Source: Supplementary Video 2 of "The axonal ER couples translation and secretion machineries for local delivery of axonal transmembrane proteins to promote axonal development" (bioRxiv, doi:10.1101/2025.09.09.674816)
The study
The authors use cultured rat hippocampal neurons to ask how transmembrane proteins made in the axon are handled there. One tool is RUSH: a hook holds a tagged cargo protein in the endoplasmic reticulum (ER) until biotin is added, which frees the cargo from the hook.

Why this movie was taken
It follows a cargo held by an axonal ER hook, without blocking conventional secretion. The hook is P180ΔCC, a truncated form of an axon-enriched ER protein, fused to streptavidin. The cargo is the synaptic protein SYT1, tagged with mNeonGreen (mNG), the only signal shown; contrast is inverted, so darker means more cargo. A stretch of distal axon is filmed live after biotin addition. Left: overview (scale bar 10 µm). Right: enlargements of the magenta and orange boxes (scale bar 2 µm). The matching figure states one image per minute for 120 min; the clock, 00:00 to 02:00, is therefore read as hours:minutes. The exact delay after biotin is not given.

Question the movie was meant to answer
Does the distribution of SYT1 cargo in the distal axon change after biotin addition, and if so, where, when and how?

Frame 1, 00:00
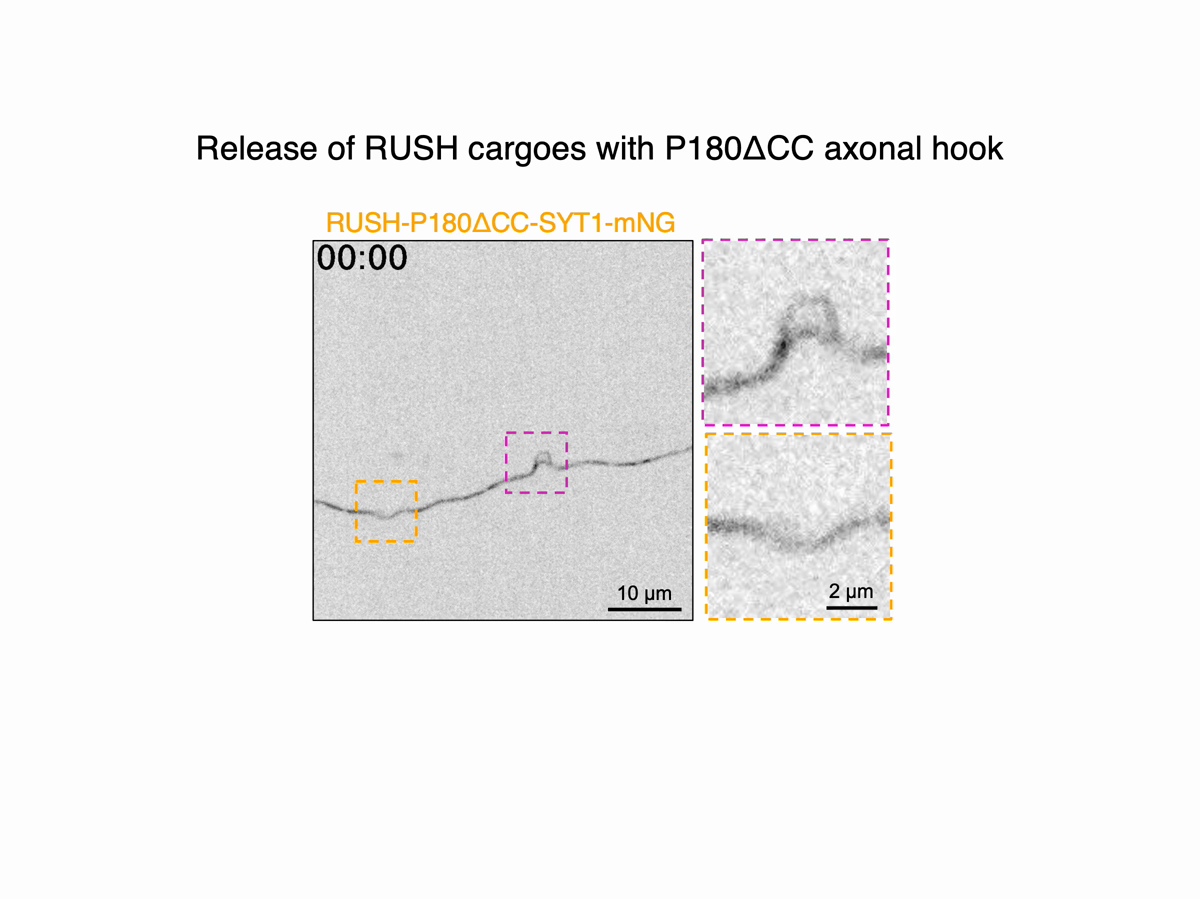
The distal axon holds its SYT1 cargo in what looks like one continuous ER network. Axonal ER is known from other work to be a set of thin, interconnected, mostly smooth-looking tubules running the length of the axon. Ribosomes do contact these tubules, and P180 is an axon-enriched ER protein that helps dock them (PMC11338522), but no classical Golgi stacks lie nearby. SYT1 is a single-pass membrane protein that normally ends up on synaptic vesicles, where it senses calcium. Most of it is thought to be made in the soma, pass through the Golgi and travel out in carriers. Here the P180ΔCC hook places the cargo in the axonal ER instead, held through streptavidin. Biotin competes for that bond, so the experiment asks whether freed SYT1 can leave the ER locally or stays there, diffuses away or moves back toward the soma for processing.

At this first time point SYT1-mNG fills the axon as an almost unbroken line, with gradual variations in density and no clearly separate vesicle-like spots. At one site the signal splits into a small loop about 2 µm across, probably an ER tubule ring inside a widening or a looped neurite branch, with denser cargo at its base. The shallow bend elsewhere carries fainter, smooth signal. The cargo therefore looks ER-like at the start; without an image from before biotin, this cannot say whether any of it has already moved.

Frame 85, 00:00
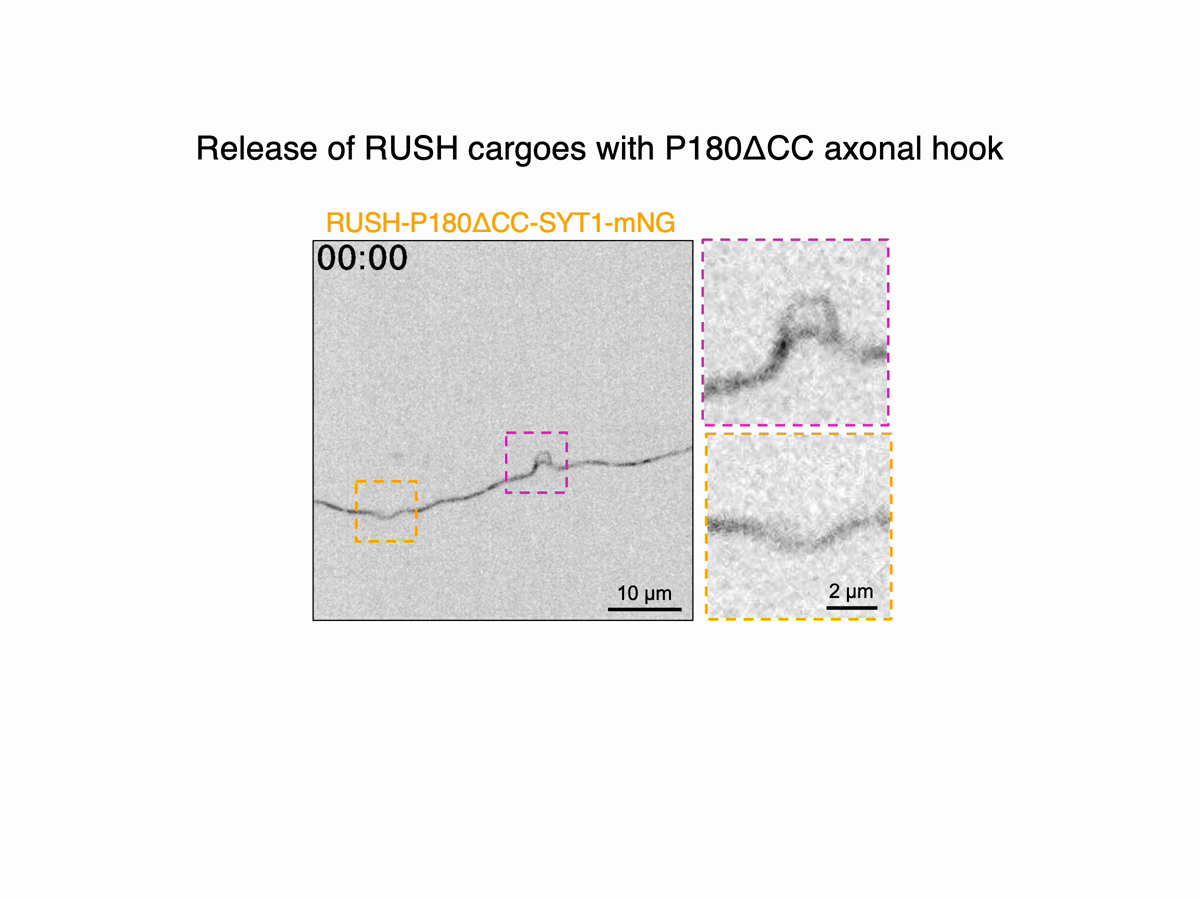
The axonal ER shows the same SYT1-mNG distribution as before, and the clock still reads 00:00, so this is the same time point rather than a later one. The continuous line, the small loop with denser cargo at its base and the fainter bend are all unchanged. This says nothing yet about whether the ER keeps its cargo after biotin, because no biological time has passed.

It does fix the baseline: the cargo is spread along the axon without distinct puncta. If freed SYT1 leaves the ER locally, the line should probably fade between newly formed spots. If it stays in the ER, the line should persist.

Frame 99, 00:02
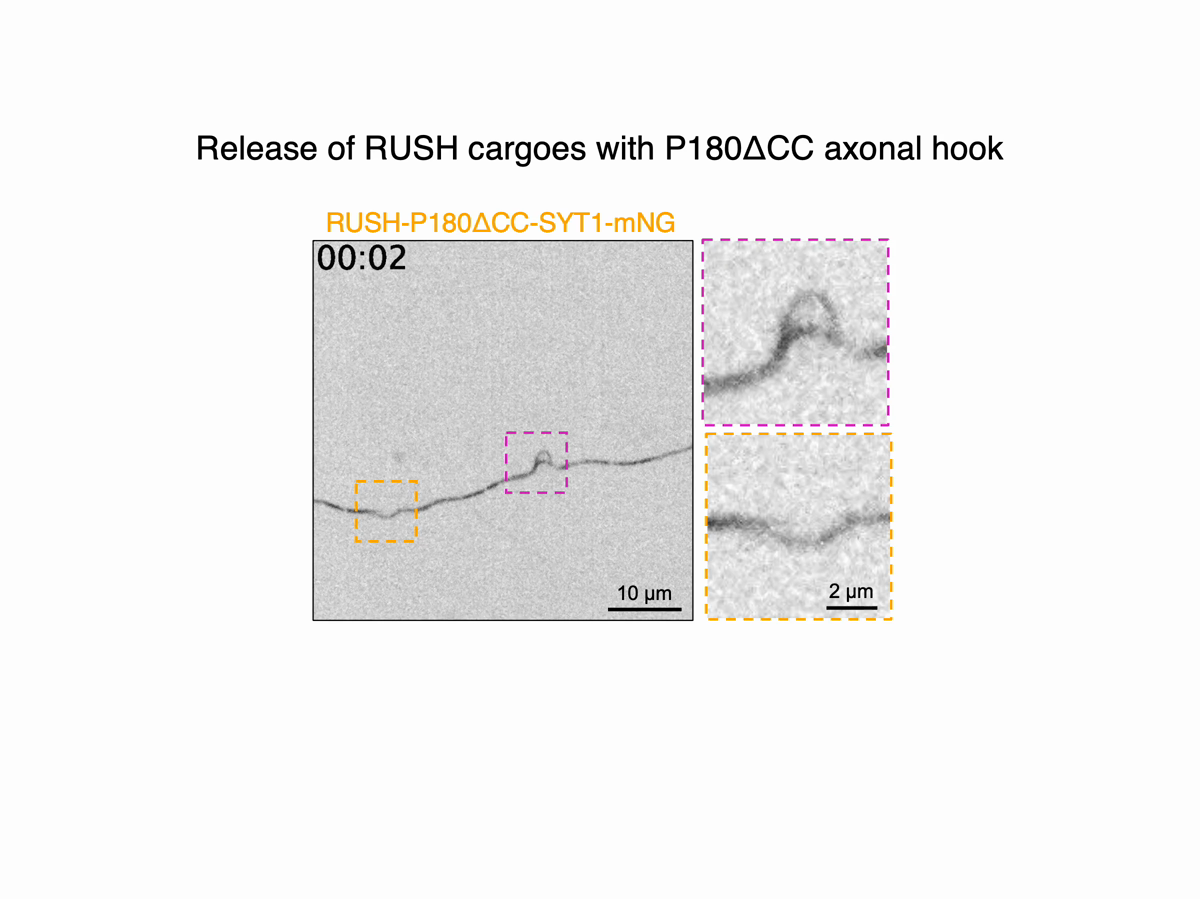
The axonal ER still holds its SYT1 cargo two minutes on: the line stays continuous from end to end, with no separate puncta and no faded gaps. This is too early to count against local release. In RUSH experiments in cell bodies, biotin typically frees the hook within minutes, but cargo takes roughly 10 to 20 minutes to gather visibly at exit sites or the Golgi, and unhooked SYT1 still inside the tubules would look the same as hooked SYT1.

The clearest difference is in the loop, whose outer arm goes from squarish to a smooth arch while both ends stay attached. The dense patch at its base looks more even, though this is close to frame-to-frame noise. Such bending fits a flexible ER tubule, or slight movement of a looped neurite; it is not evidence of cargo leaving. The faint bend keeps its thin, unbroken signal.

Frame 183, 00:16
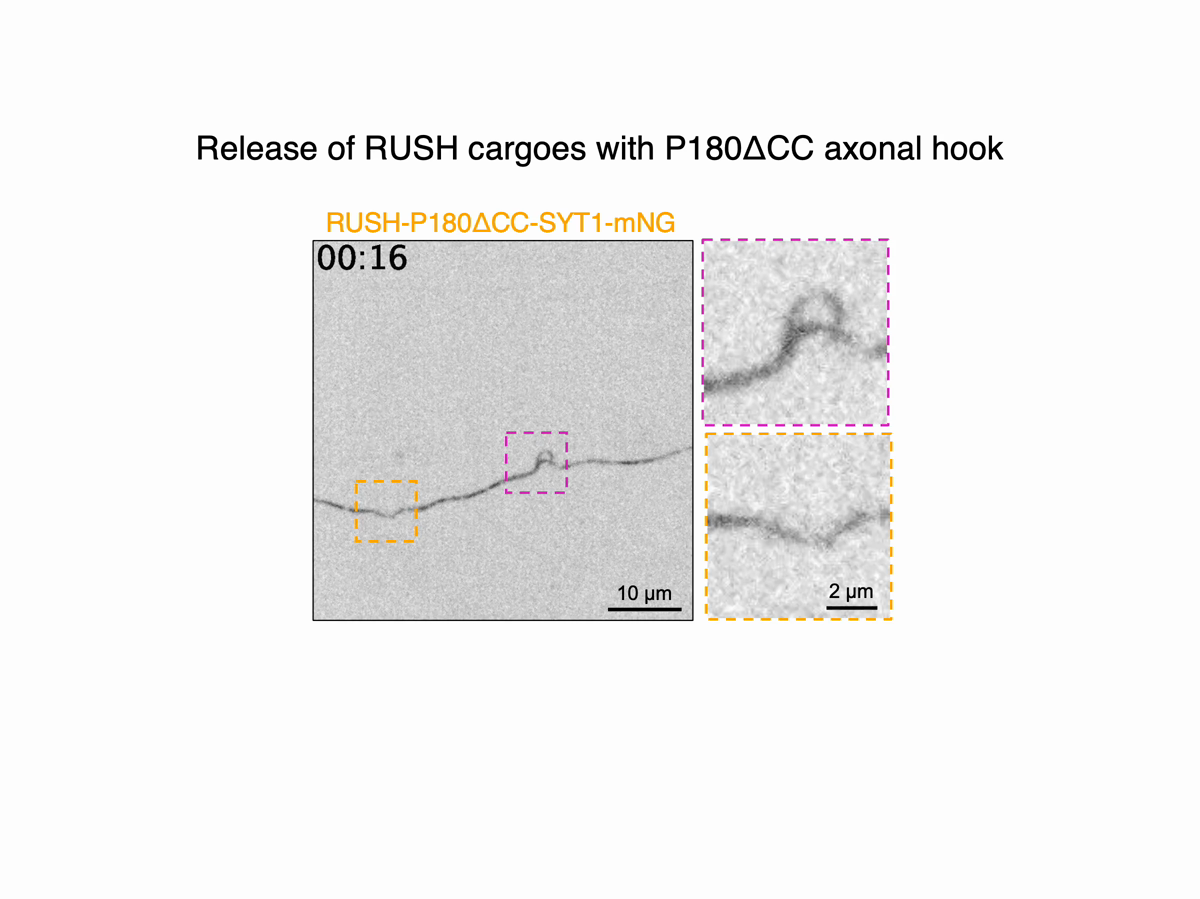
The axonal ER still carries its SYT1 cargo as one continuous line 16 minutes into the recording, with no stable puncta and no cleared stretches between them. This is not yet evidence of slow export: in a soma filmed in the same study, RUSH-SYT1 is still largely diffuse at 16 minutes on that movie's clock and gathers into Golgi-like patches only at about 18-21 minutes. Freed SYT1 could also be spreading within the tubules, which this signal cannot distinguish from cargo still on the hook. Retention is therefore not yet established.

What changes is shape. The faint bend sharpens from a shallow curve to a V with a small point at its apex, and the loop ends as a rounder ring, its base now traceable toward the neighbouring axon. Membrane tension, pulling along microtubules or slight movement of the neurite could each do this. The apex is not clearly denser than its surroundings, so I would not call it an exit site.

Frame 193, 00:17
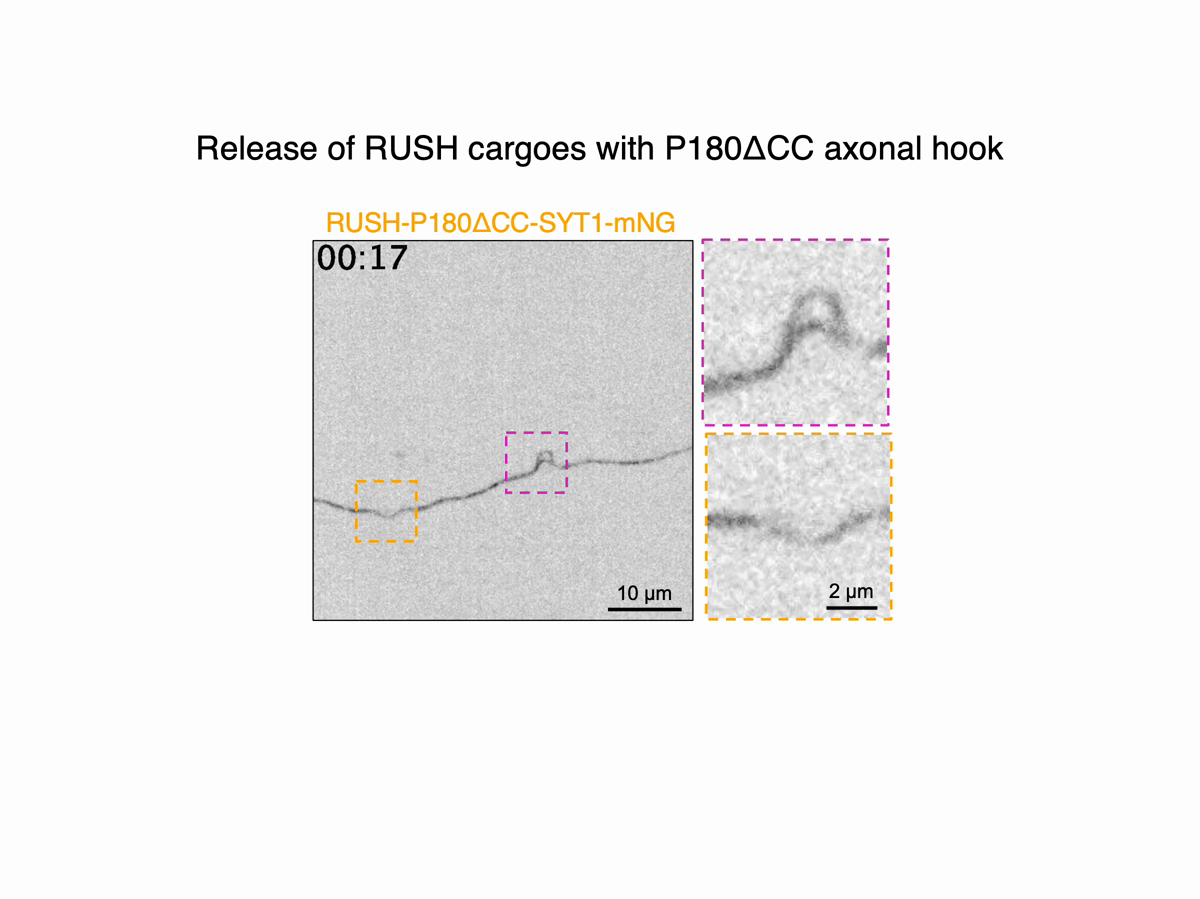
The axonal ER keeps its SYT1 cargo in the same line-like distribution over this single minute, with no new puncta and no lasting cleared stretch, so there is still no sign of cargo gathering into local carriers. The faint bend relaxes from a pointed V to a rounded trough, and the loop becomes a slightly taller, narrower arch while both sides stay attached. The point at the bend's apex, described in the last note, was therefore a passing shape rather than the start of a lasting change, which further weakens any reading of it as an exit site.

Reversible bending on this timescale fits a flexible tubule, or a thin neurite shifting slightly. The link from the loop to the axon beyond it, and one flank of the bend, look fainter now, but the signal there is already close to background, so I would not read this as ER breakage or cargo loss.

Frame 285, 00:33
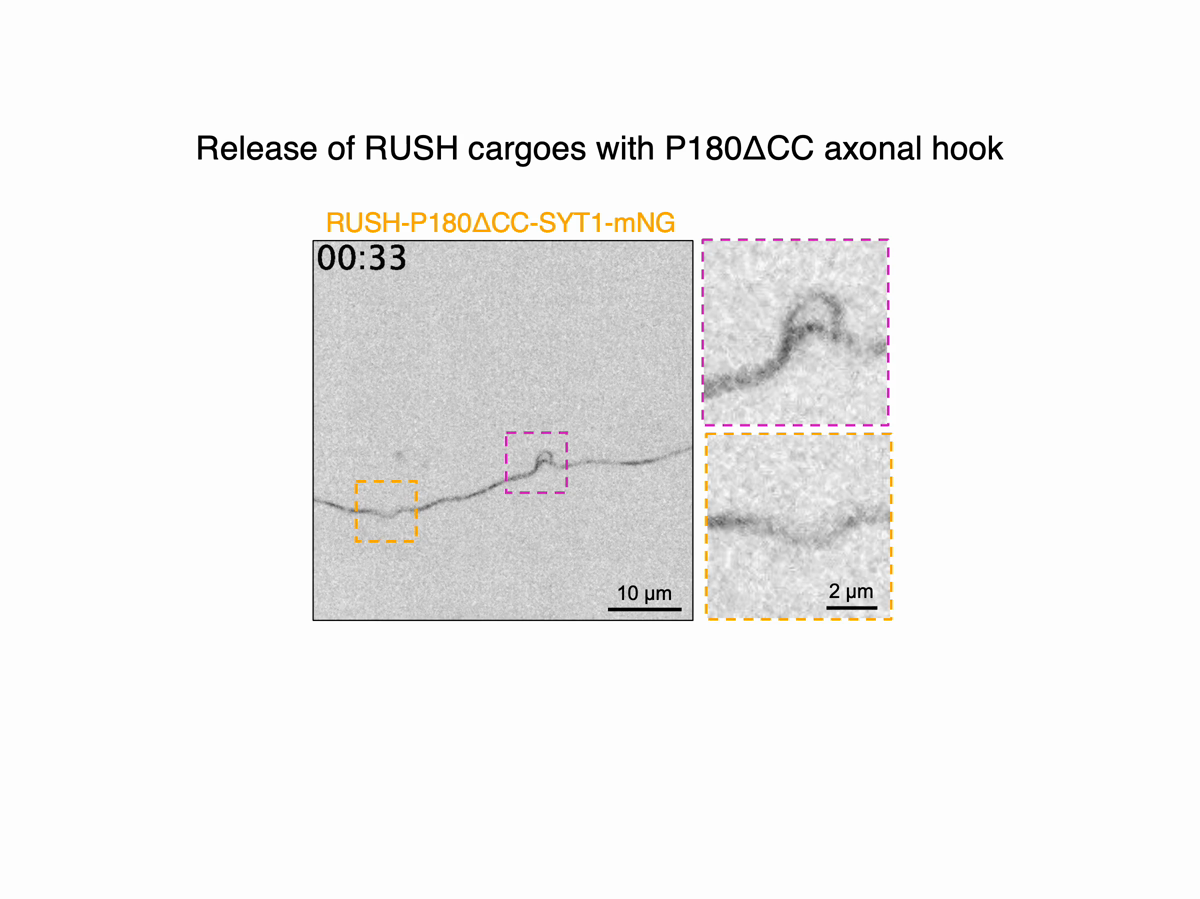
The axonal ER still holds its SYT1 cargo as a continuous line at 33 minutes, with no lasting puncta or cleared stretches, but the line is thinning unevenly. Since 00:17 the signal falls by roughly 15-20% in the stretch leading to the bend and in the axon just beyond the loop, yet hardly at all in the loop itself. Bleaching alone should fade all of them alike, so freed SYT1 may also be diffusing away along the tubules; a slight focus difference between segments could add to this.

In a soma filmed in the same study, RUSH-SYT1 has gathered into Golgi-like patches by about 21 minutes on that movie's clock, so the case against rapid, bulk local export here is getting stronger. A few small carriers could still be missed against the line, especially at one image per minute, and without a release control the signal cannot separate freed from hooked cargo.

The loop stays attached, and its link to the axon beyond is traceable again, which supports reading the earlier gap as weak signal rather than ER breakage. The bend alternates between pointed and rounded before ending as a broad trough, probably from small movements of a tubule or neurite, with no cargo accumulating there.

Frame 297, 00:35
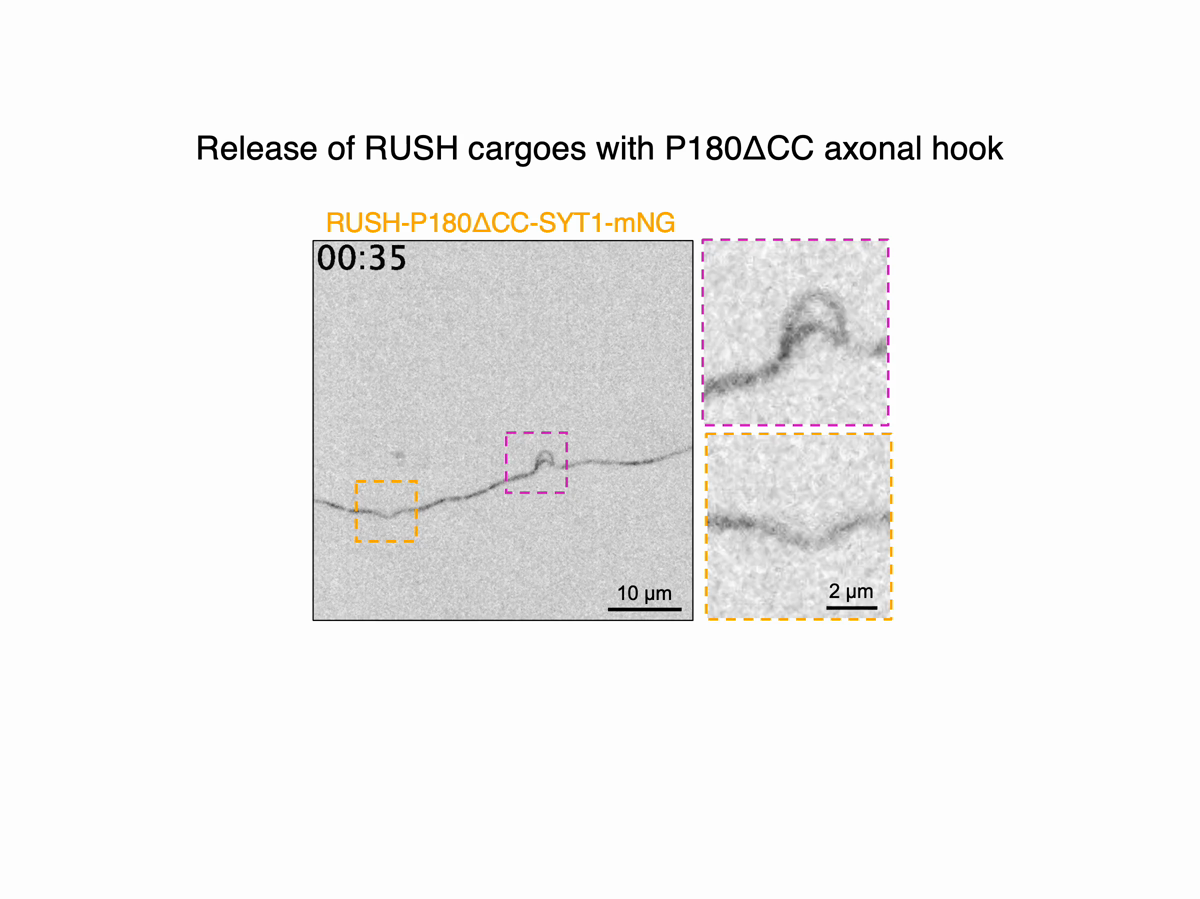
The axonal ER keeps its SYT1 cargo in the same continuous line over these two minutes, with no new puncta, cleared stretches or general fading. The interval is too short to change the case on local export by itself.

The movement is again in shape. The faint bend goes from a broad trough back to a shallow V, with no lasting cargo build-up at its apex. The loop becomes a slightly taller arch, its two strands more clearly separated, while the strand nearer the axon stays the denser one. Cargo in both strands suggests two tubules or thin neurite segments enclosing a gap, not a vesicle filling with released SYT1. One marker cannot tell these two apart.

The link to the axon beyond looks faint again. It has weakened and recovered before, so this is probably dim signal near background rather than a broken tubule.

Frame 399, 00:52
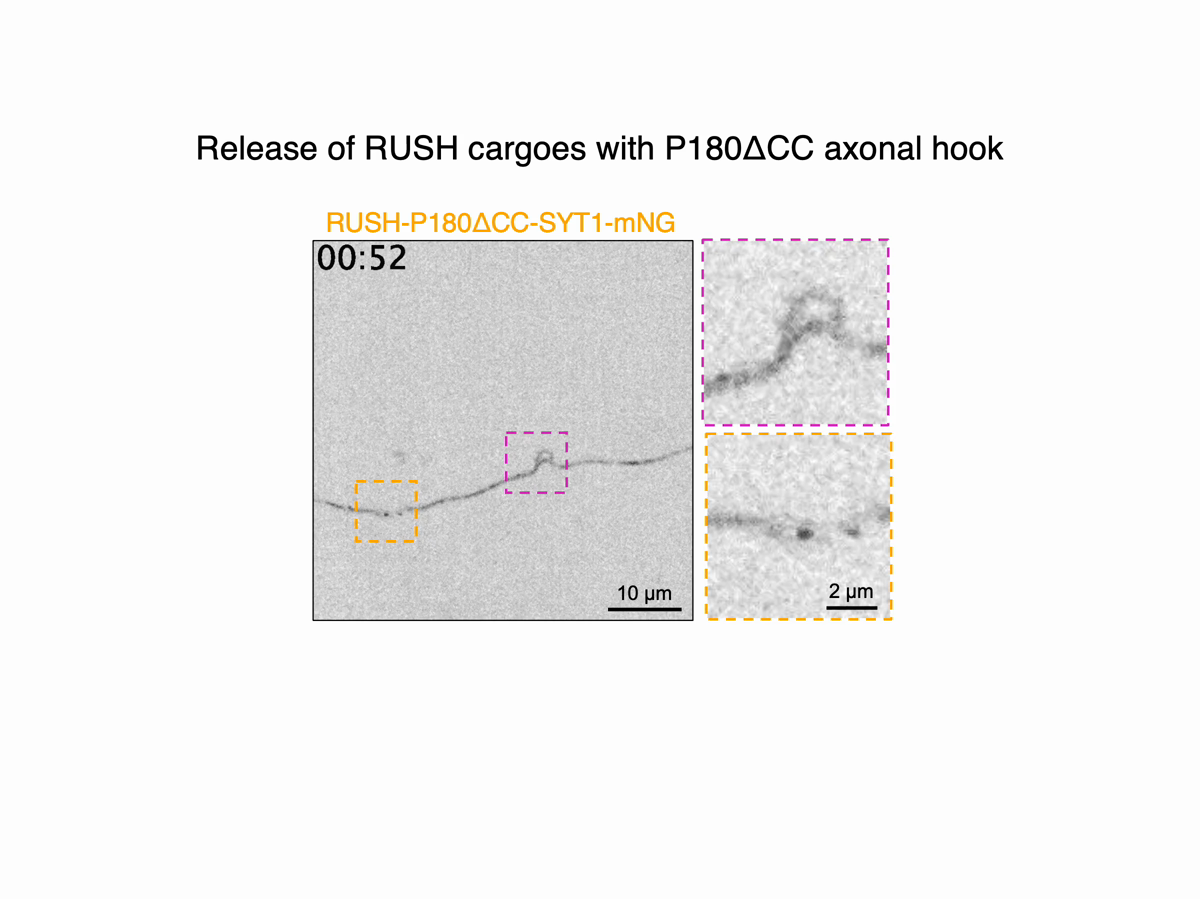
At the shallow bend, the axon's SYT1 cargo now begins to gather into spots, the first clear change in where the cargo sits. The bend's line becomes faint and patchy from about 00:43; a weak spot is recognisable at 00:47, and by 00:50 it stands out as a dense punctum, with a smaller neighbour and little signal between them by 00:52. As this happens the bend itself flattens, its trough going from about 0.9 to 0.6 µm deep between about 00:47 and 00:50.

The bend is not quite alone: a second spot strengthens from about 00:49 some 5 µm away on the side opposite the loop, and a first bead shows on the axon leading to the loop at 00:52. The loop itself is still a filled arch. Build-up as the line thins suggests that nearby cargo is being concentrated, at ER exit sites, in post-ER carriers or in fragments of constricting ER. The simultaneous change of shape favours a structural change of the ER or neurite at least as much as export, and a carrier arriving from elsewhere is not excluded. Whether the spots last is still unknown. My earlier case against local export should be narrowed to fast, bulk export.

